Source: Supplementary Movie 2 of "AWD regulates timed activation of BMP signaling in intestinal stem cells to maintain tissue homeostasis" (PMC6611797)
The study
The authors ask how the BMP type I receptor Thickveins (Tkv) is controlled in intestinal stem cells (ISCs) of adult female flies, in undamaged guts and after oral infection with the bacterium Ecc15. They use genetics, immunostaining, flow cytometry and live imaging of dissected guts.

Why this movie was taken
It is the wild-type, uninfected condition in a set of live recordings that also includes infected guts and ISCs with altered levels of the nucleoside diphosphate kinase AWD. Tkv-GFP (green) was overexpressed for 7 days with an ISC-specific, temperature-controlled driver (esgG4, Su(H)GBEG80, tubG80ts). LysoTracker Red (red) marks lysosomes/acidic compartments; as a dye applied to the whole gut, it is not restricted to ISCs. Guts were dissected, held under low-melting agarose in culture medium and imaged ex vivo by confocal microscopy (40× objective). Single two-colour panel; one frame every 30 s for about 30 min; printed clock is minutes:seconds (00:00 to 29:30). No scale bar is visible.

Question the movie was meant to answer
In ISCs of uninfected guts, how is Tkv-GFP distributed over time, and how does it relate in position to the LysoTracker signal?

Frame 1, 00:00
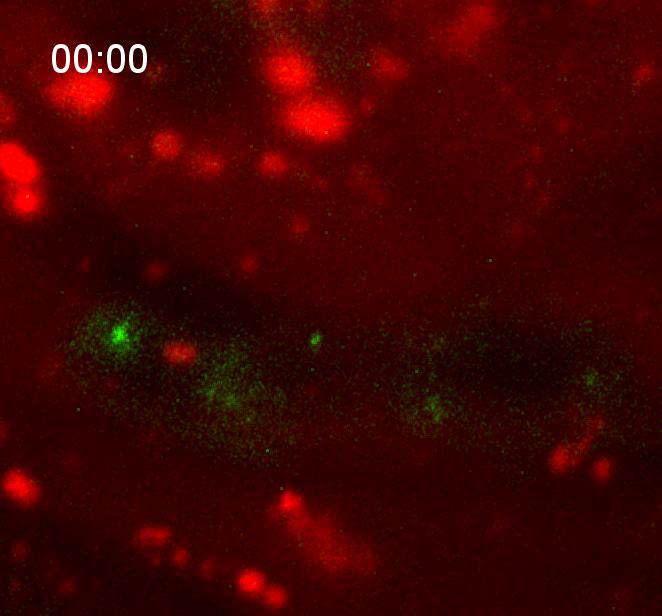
The midgut epithelium contains basal intestinal stem cells (ISCs) among large absorptive enterocytes. In ISCs, Tkv binds BMP ligands such as Dpp and, with a type II receptor, phosphorylates Mad. From other work, signalling depends partly on trafficking: surface receptors are endocytosed, then recycled or sent to acidic lysosomes for degradation. AWD, a nucleoside diphosphate kinase, has been proposed to supply GTP to dynamin for internalisation (PMC10713741), although in fly follicle and wing disc cells it also acts later, at Rab5 early endosomes (PMC3937027). This movie sets the uninfected baseline: where the receptor resides, and whether it meets acidic compartments.

At the start, one elongated cell, presumably an ISC given the driver, holds most of the Tkv-GFP. Its receptor is a weak haze, with no sharp plasma-membrane outline, that thickens into two pools: a compact, bright focus near one end, probably an endosomal or other vesicle cluster, and a looser pool toward the other end. Thin haze joins the pools and no dark border separates them, so one cell is likelier than two, though a tightly apposed pair is possible. A small isolated punctum lies just beyond it, then a fainter labelled area whose clumps flank a dark oval, probably a nucleus.

The largest acidic bodies lie outside the labelled cells, probably in enterocytes. One LysoTracker body lies between the bright cell's two pools, apparently within its outline, and carries no Tkv-GFP focus. So most detectable receptor is outside strongly acidic compartments, although acid dims GFP and could hide receptor already in lysosomes. One frame cannot show whether the foci are stable or in transit.

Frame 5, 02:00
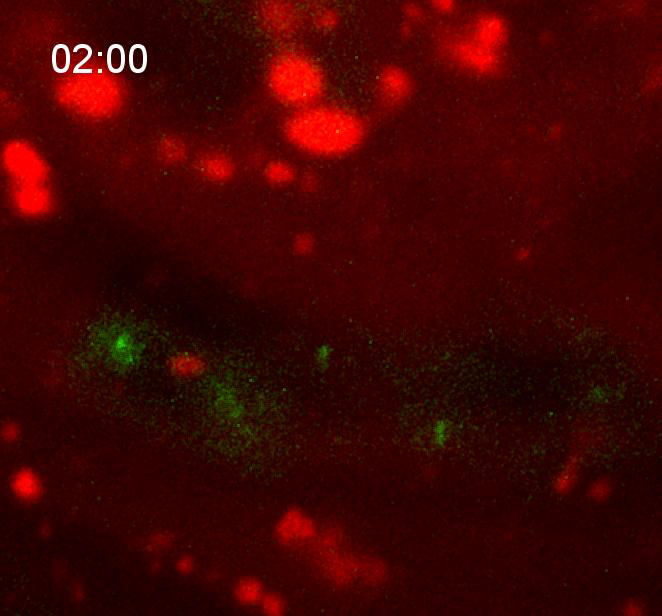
The bright ISC keeps most of its detectable Tkv-GFP in the same two pools for two minutes, so its main focus is not a vesicle passing through within one 30-s interval. The focus stays inside its receptor haze but looks less compact, its peak about a fifth weaker, while the looser pool at the other end changes little. Such persistence suits a relatively stable endosomal cluster, within which vesicles may still exchange receptor faster than 30-s sampling can follow. In the fainter labelled area, a loose clump tightens into a brighter, elongated spot, while the isolated punctum dims and spreads. Vesicle clustering or dispersal could do this, but so could a small focus shift.

A depth shift is likely. Two small acidic bodies just beyond the bright ISC fade steadily over these two minutes, while large bodies, probably in enterocytes, brighten, so this is not evidence of changing acidity. The LysoTracker body between the ISC's two pools stays separate from both dense centres, so no receptor delivery to an acidic compartment is visible.

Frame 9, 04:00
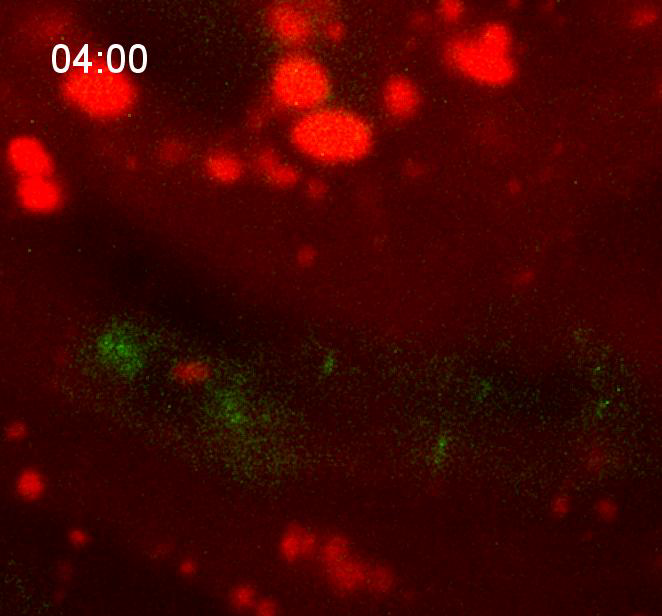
The bright ISC keeps Tkv-GFP in the same two territories, but its focus loosens: over two minutes the single sharp peak loses about a third of its height and gives way to several weaker spots in the same receptor-rich patch. A cluster of endosomes or other vesicles could be rearranging in one region of the cytoplasm. Slow depth drift explains it at least as well, because the two small acidic bodies beyond the cell have now nearly vanished while large ones, probably in enterocytes, sharpen and enlarge. In the fainter labelled area, the elongated spot dims and a weak clump appears near it from 03:00, with no visible path linking the two. The isolated punctum persists.

The LysoTracker body between the ISC's two pools still lies in thin receptor haze without taking on a Tkv-GFP focus, so the loss of the peak is not visible delivery to a lysosome. Far from the ISC, a weak GFP-channel haze grows around the large acidic bodies as they brighten. It forms no puncta and probably also reflects the changing depth, or spill from the strong dye signal.

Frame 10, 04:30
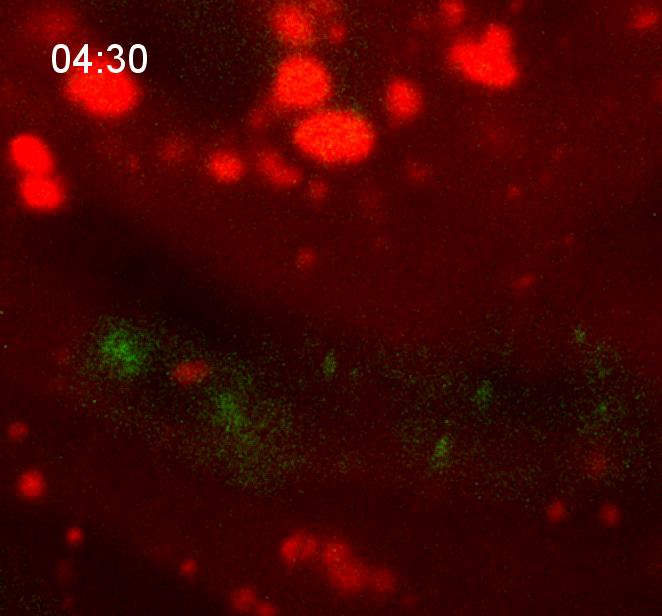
The bright ISC makes no clear redistribution of Tkv-GFP in these 30 s: receptor stays in the same two pools. The separate spots seen at 04:00 blend back into one grainy patch of unchanged peak brightness, which weakens the reading of a loosening vesicle cluster. Splitting and merging this quickly may be small vesicles jostling within a stable endosomal region, but with so weak a signal, noise or slight focus changes could look the same. In the fainter labelled area, the elongated spot persists and the clump near it is a little more distinct, with no visible transfer between them. The isolated punctum also remains, slightly dimmer.

The LysoTracker body between the ISC's two pools still carries no Tkv-GFP focus, so there is again no visible lysosomal delivery. The large acidic bodies, probably in enterocytes, keep their shapes and shift slightly together, which fits tissue movement rather than organelle fusion or transport.

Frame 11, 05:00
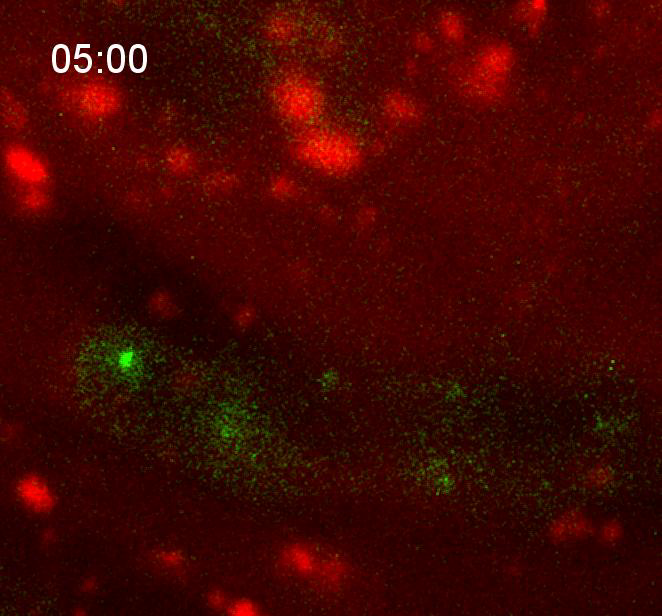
The cells are suddenly sampled at a different depth, probably because the recording was restarted and refocused rather than because the gut contracted. Within one interval the field jumps sideways several times farther than its usual drift, and the GFP channel becomes brighter and noisier even where there are no labelled cells, which tissue movement would not do. Acidic bodies change together: the large ones, probably in enterocytes, dim and blur, while the two small ones just beyond the bright ISC, which had faded by 04:30, return. Simultaneous loss of acidity in so many separate organelles is unlikely.

At this depth the ISC again shows a compact, intense Tkv-GFP focus. Its extra brightness is partly a detection change, but its compactness returns together with the small bodies that accompanied it at 00:00, so the loosening seen by 04:00 was probably slow drift out of the best plane. Rapid reclustering is not excluded. In the fainter area, the elongated spot is now a loose clump in haze.

The LysoTracker body between the ISC's two pools nearly disappears, probably out of plane. The bright receptor focus carries no visible LysoTracker signal, so this pool still appears non-acidic.

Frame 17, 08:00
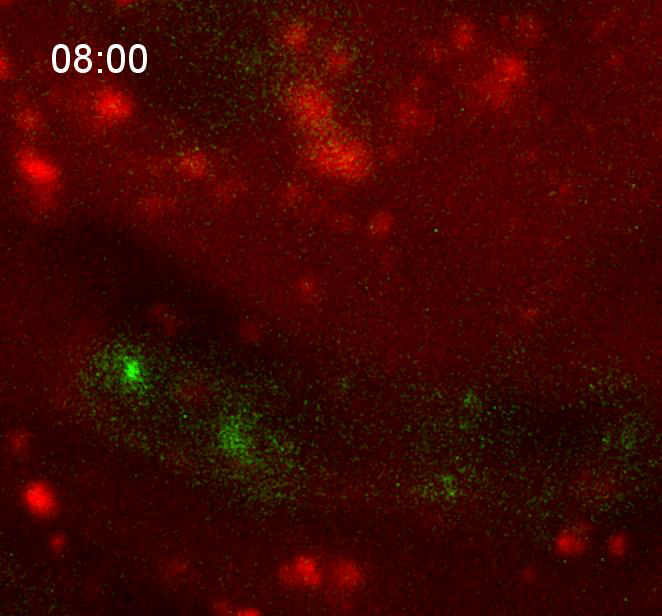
The bright ISC keeps its compact Tkv-GFP focus throughout these three minutes, moving only with the slow drift of the tissue. This supports a long-lived vesicle cluster. The focus persists across another, smaller apparent depth shift between 06:00 and 06:30, when several large acidic bodies dim together, so the cluster probably has some depth. The pool toward the cell's other end stays mostly diffuse with a denser centre.

The isolated punctum is compact at 06:00 but is lost into background at 06:30, during that shift, with only a trace by 08:00. It probably left the focal plane, though dispersal or degradation cannot be excluded. The small spots in the fainter labelled area flicker without a clear path.

The receptor focus still lacks LysoTracker signal, and the dim acidic body between the cell's two pools gains no focus. Away from the ISC, the GFP-channel haze over the large acidic bodies stays level from 05:00 to 08:00, even as those bodies dim. Being diffuse and not following the acid signal, it more likely reflects another cell at a different depth or autofluorescence than receptor delivered to lysosomes.

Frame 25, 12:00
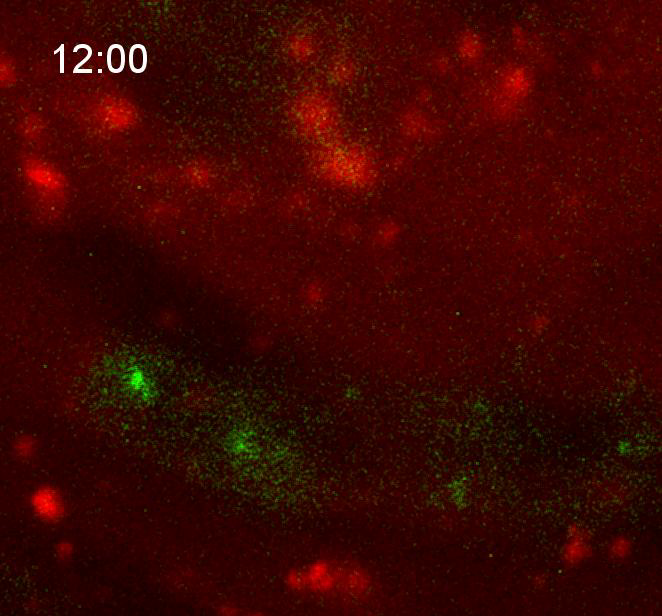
The bright ISC still holds its main Tkv-GFP pool in one place, so the focus has now lasted at least seven minutes since 05:00 with little change in brightness or shape. No receptor visibly leaves it. The denser centre of the cell's other pool only flickers. At the outer side of the fainter labelled area, two weak spots are visible at 10:30 and a compact punctum stands out by 12:00, through vesicle clustering or entry into the focal plane. A weak spot between the bright and faint areas is intermittently visible, probably the isolated punctum, which makes its permanent loss less likely.

Outside the ISC, small acidic bodies beside a large one come and go from frame to frame between 08:30 and 12:00 while neighbouring organelles stay fairly steady. This probably reflects local lysosome movement in enterocytes, so acidic organelles are not simply static. Even so, the LysoTracker body between the ISC's two pools stays dim and separate, with no visible receptor delivery. The two small bodies just beyond the cell fade slowly, as they did before 04:30, which suggests a renewed slow depth drift.

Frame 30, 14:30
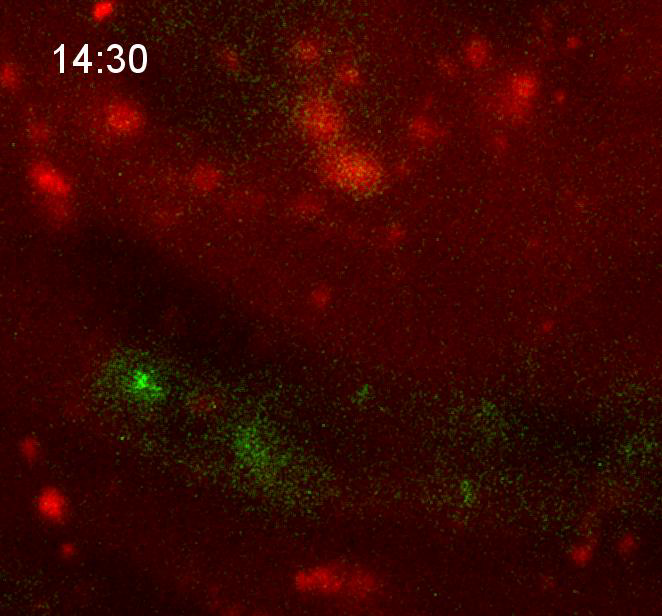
The bright ISC keeps the same receptor arrangement for another two and a half minutes, suggesting a pool that is retained, or replenished as fast as it leaves. Its Tkv-GFP focus remains within its haze, slightly less sharp than at 12:00, while the denser centre of its other pool loosens a little. Both changes are small and accompany further fading of the two small acidic bodies beyond the cell, so slow depth drift is a sufficient explanation. The compact spot at the outer side of the fainter labelled area is still visible at 12:30 and 13:00 and becomes diffuse by 14:00. It therefore lasts about a minute or more, which fits a short-lived cluster or a vesicle drifting through focus. The isolated punctum remains weakly detectable between the labelled areas.

The LysoTracker body between the ISC's two pools becomes a little more distinct but stays clear of their dense centres, so delivery is still not visible. Elsewhere, two small acidic bodies appear sharply at 14:00, then are dimmer or displaced 30 s later, while large neighbours barely change. They are probably mobile lysosomes or late endosomes in enterocytes, though passage through focus is possible. The diffuse GFP-channel haze over large acidic bodies persists without forming puncta.

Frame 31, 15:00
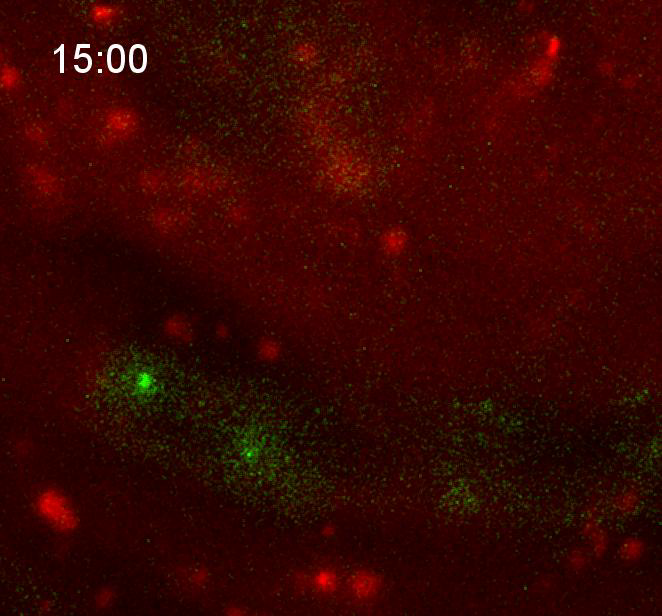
The cells are again sampled at a new depth from one frame to the next, as at 05:00 and exactly ten minutes after it. A scheduled or manual refocus is therefore likelier than a muscle contraction, and most of this change is not trafficking. Several large acidic bodies, probably in enterocytes, dim together, while the two small ones just beyond the bright ISC return at almost the brightness they had at 05:00, with a third, smaller one between them. The ISC barely moves sideways, which fits a mainly axial change.

The ISC's Tkv-GFP focus stays in place and becomes rounder and more compact. It has therefore been compact each time these small bodies were in focus, so its vesicle cluster persists and its earlier softening was probably depth drift. Its other pool now shows a small bright point within its haze, probably a vesicle brought into focus, though new clustering is possible. The isolated punctum and the LysoTracker body between the two pools are lost, probably out of plane. The newly visible acidic bodies carry no Tkv-GFP focus.

The GFP-channel haze near the large acidic bodies remains as they fade, which weakens any reading of it as lysosomal receptor.

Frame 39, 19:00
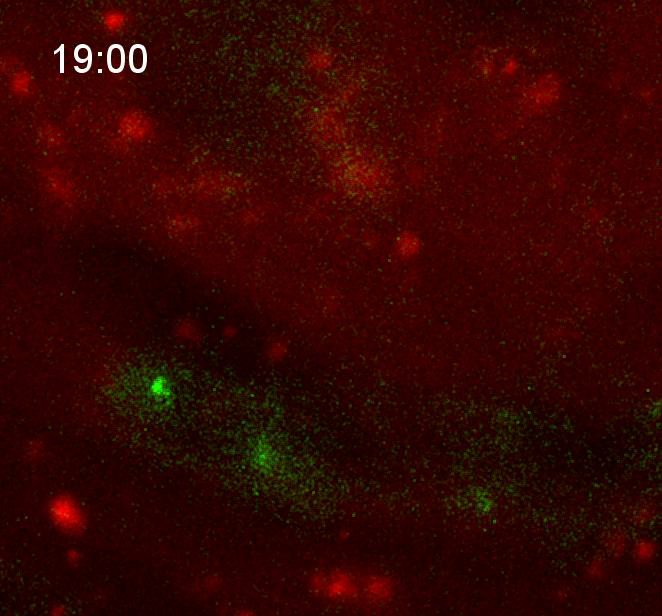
The bright ISC continues to hold Tkv-GFP in the same two pools, and its focus is now traceable for 14 minutes since 05:00. It moves only with the slow drift shared by nearby acidic bodies. Its brightness and compactness hardly change and no receptor visibly leaves, so the cluster is probably retained or steadily replenished. The bright point in the cell's other pool merges into a denser haze by 16:30, so it was not a lasting new focus. The spots in the fainter labelled area only flicker.

The two small acidic bodies just beyond the ISC remain visible, dimming by about a quarter, without gaining Tkv-GFP. Their persistence shows that the new depth reached at 15:00 was kept, as expected after refocusing.

Far from the ISC, small LysoTracker bodies change position around an elongated acidic structure, which looks rounder by 19:00, while neighbours stay steady. This probably reflects local movement of lysosomes in an enterocyte; fusion or fission cannot be resolved.

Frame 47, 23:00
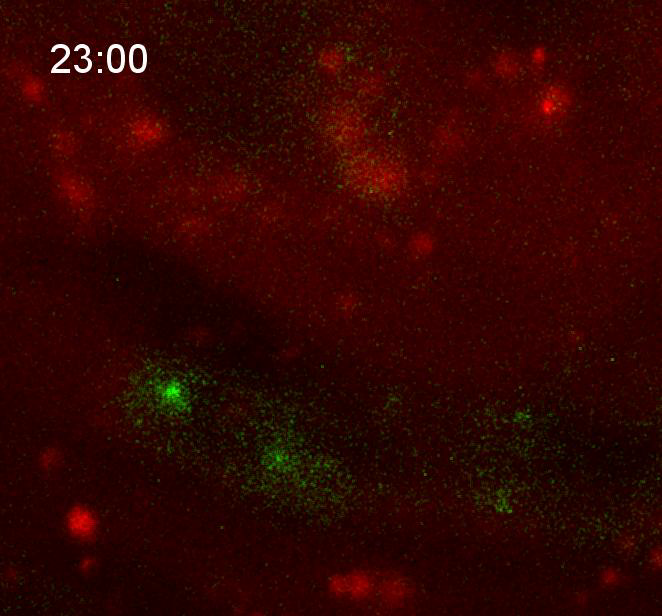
The bright ISC keeps Tkv-GFP in the same two pools, and its focus can now be followed for 18 minutes since 05:00. It drifts with nearby acidic bodies and looks somewhat weaker and less sharply peaked at 23:00, but no receptor visibly leaves. Slow defocus, bleaching or slight vesicle dispersal could explain this. At 20:00 the weak GFP haze drops in one step in and outside the labelled cells while the focus keeps its brightness. That is probably another recording break with a small change in detection, not receptor loss. The denser centre of the cell's other pool and the weak clumps in the fainter area only flicker.

The small acidic bodies just beyond the ISC fade gradually, to about half their 19:00 brightness, while the isolated punctum becomes slightly clearer between the labelled areas by 23:00. Together these suggest slow depth drift rather than loss of acidity. The LysoTracker body between the ISC's two pools is barely detectable. None of these acidic bodies gains a Tkv-GFP focus.

Far from the ISC, a small, bright acidic body appears beside a larger one at 22:30 and overlaps it by 23:00, probably lysosomes meeting in an enterocyte; docking, fusion and chance overlap cannot be separated.

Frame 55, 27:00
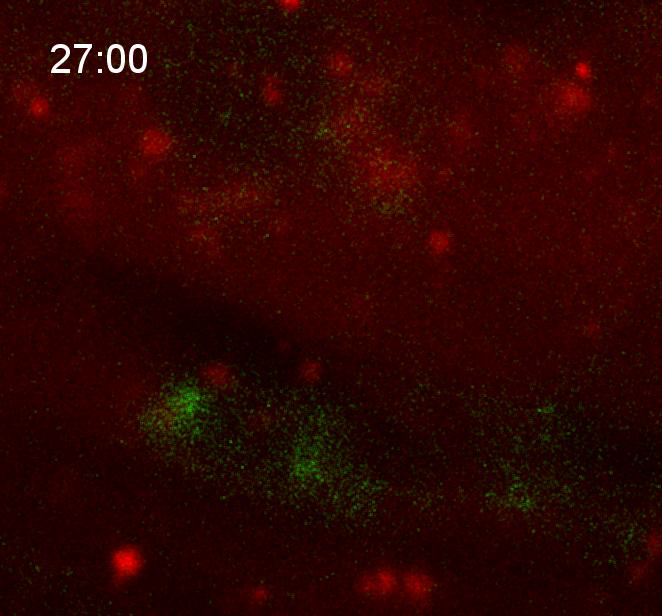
The bright ISC keeps its Tkv-GFP focus compact until 24:30, so the weakening at 23:00 was not lasting dispersal or bleaching. The isolated punctum is also at its clearest for many minutes from 23:30 to 24:30. At 25:00 the field jumps and the depth changes in one frame, again probably a refocus: the large acidic structures dim, the two small bodies beside the ISC sharpen and the punctum disappears. The focus becomes a broader patch that carries about a third less signal, and stays so to 27:00. At 15:00 the same small bodies came into focus with the cluster still compact, so returning to that depth does not fully explain the loss. A different tilt of the tissue is possible, and so is real vesicle dispersal during or after the break. The bright point in the cell's other pool recalls the one seen at 15:00 and again blends into haze by 27:00.

From 25:00, faint LysoTracker signal overlaps one side of the brighter end's receptor haze. It appears in the same frame as the depth change, so it is probably an acidic compartment within, above or below the cell that has come into view, not new acidification. The overlap is diffuse and away from the densest receptor, so it does not show lysosomal delivery. The sharper acidic body touches the patch edge without gaining a Tkv-GFP focus.

In the presumed enterocyte, a small acidic body again lies separate from the larger one by 24:00, giving no support for fusion at 23:00.

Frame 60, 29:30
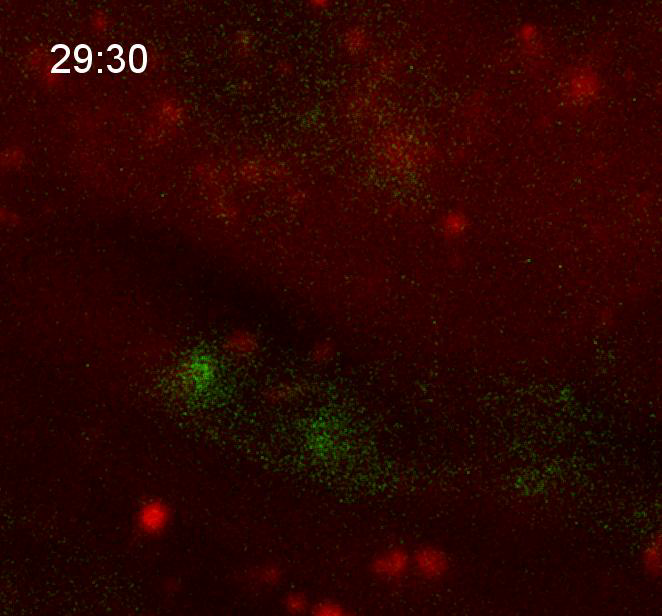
The bright ISC ends the recording with Tkv-GFP in the same two pools, but its focus does not regain the sharpness it had until 24:30. The patch tightens modestly at 27:30–28:00 and is loose again by 29:30, with the total signal in the patch still about a third lower. The vesicle cluster therefore keeps its place in the cell, but whether it has partly dispersed or is simply cut at a poorer plane stays open. The tissue also moves faster and in a new direction from 28:00, so small changes in these last frames are weak evidence. The denser centre of the cell's other pool and the clumps in the fainter area again only flicker.

The faint LysoTracker overlap on one side of the brighter end's haze weakens by 29:30 without meeting the dense focus. The acidic body between the two pools looks more elongated and lies in weak receptor haze, but gains no focus. Small acidic bodies around a large one, probably in an enterocyte, change position too quickly to follow individually.

Over 30 minutes, therefore, this uninfected ISC retains or replenishes a mostly non-acidic Tkv-GFP pool. Visible lysosomal delivery never occurs, but acid-dimmed GFP and unsampled depths could hide some turnover, and overexpression may enlarge the pool.

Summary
Intestinal stem cells (ISCs) receive BMP signals through Tkv. From other work, internalised receptor can be recycled or degraded in acidic lysosomes. In this uninfected gut, one bright elongated cell, presumably an ISC, kept Tkv-GFP in the same haze and two pools for 29.5 minutes, beside a fainter labelled area whose spots came and went. The two pools lie in one continuous haze, so one cell is likelier than two, though an apposed pair is possible. The cell's compact focus looked looser by 04:00–04:30 and was compact again from 05:00 to 24:30. At 25:00 it broadened and lost about a third of its signal, and it recovered little by 29:30. Its other pool stayed more diffuse. Abrupt changes at 05:00, 15:00 and 25:00 fall ten minutes apart and probably reflect refocusing; detection also changed at 05:00 and probably at 20:00. They are weak evidence for trafficking. Acidic bodies, the largest probably in enterocytes, moved locally, and many dimmed. No receptor visibly entered them. The pool was retained, or replenished as fast as it was lost, at least until 24:30.

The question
Partly answered. Tkv-GFP stays in a diffuse pool plus one or a few foci, without a clear plasma-membrane outline, and its broad distribution is stable (00:00, 12:00, 19:00, 29:30). The dense foci almost never coincide with LysoTracker bodies. The same measurement finds overlap for about one focus in eight in the paper's infected wild-type recording (3% by chance), so overlap would have been detectable, but one gut per condition, with different optics and contrast, cannot prove an infection effect. One LysoTracker body lies between the bright cell's two pools, apparently inside its outline, and gains no focus (00:00, 04:30, faintly 29:30). Some diffuse overlap occurs: weak LysoTracker signal covers one edge of the cell's haze from 25:00, and GFP-channel haze covers acidic bodies away from it (12:00, 19:00). Acid-dimmed GFP, changing focal depth, few cells and unmarked cell borders prevent excluding lysosomal turnover. This movie alone cannot show effects of infection or AWD.

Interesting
First, receptor is unevenly arranged within what is probably one ISC: a dense focus near one end, a looser pool toward the other, and an acidic body between them. The pattern is clear; that it is one cell is probable. A membrane and nuclear marker would settle the cell outline, and Rab5, Rab7, Rab11 and Golgi markers, with pMad staining, would identify the compartments and relate them to signalling.

Second, the focus lasts far longer than a single vesicle's usual passage would suggest. It could be a stable organelle that exchanges receptor, or an overexpression store. Persistence to 24:30 is fairly certain; exchange is untested, and its partial loss at 25:00 could be dispersal or a poorer plane. FRAP or photoconvertible Tkv in z-stacks, repeated with endogenously tagged receptor, would separate these.

Third, many large acidic bodies are much dimmer by 29:30 than at 04:30, while some small ones stay bright. Part of the loss comes in steps at the probable refocusing points, and the diffuse LysoTracker signal also falls steadily, as it does in two of the paper's other recordings, which suggests bleaching or dye loss. Lost acidity in enterocytes ex vivo is possible, but my confidence in it is low. Z-stacks with a Lamp marker and a ratiometric pH probe would test it.

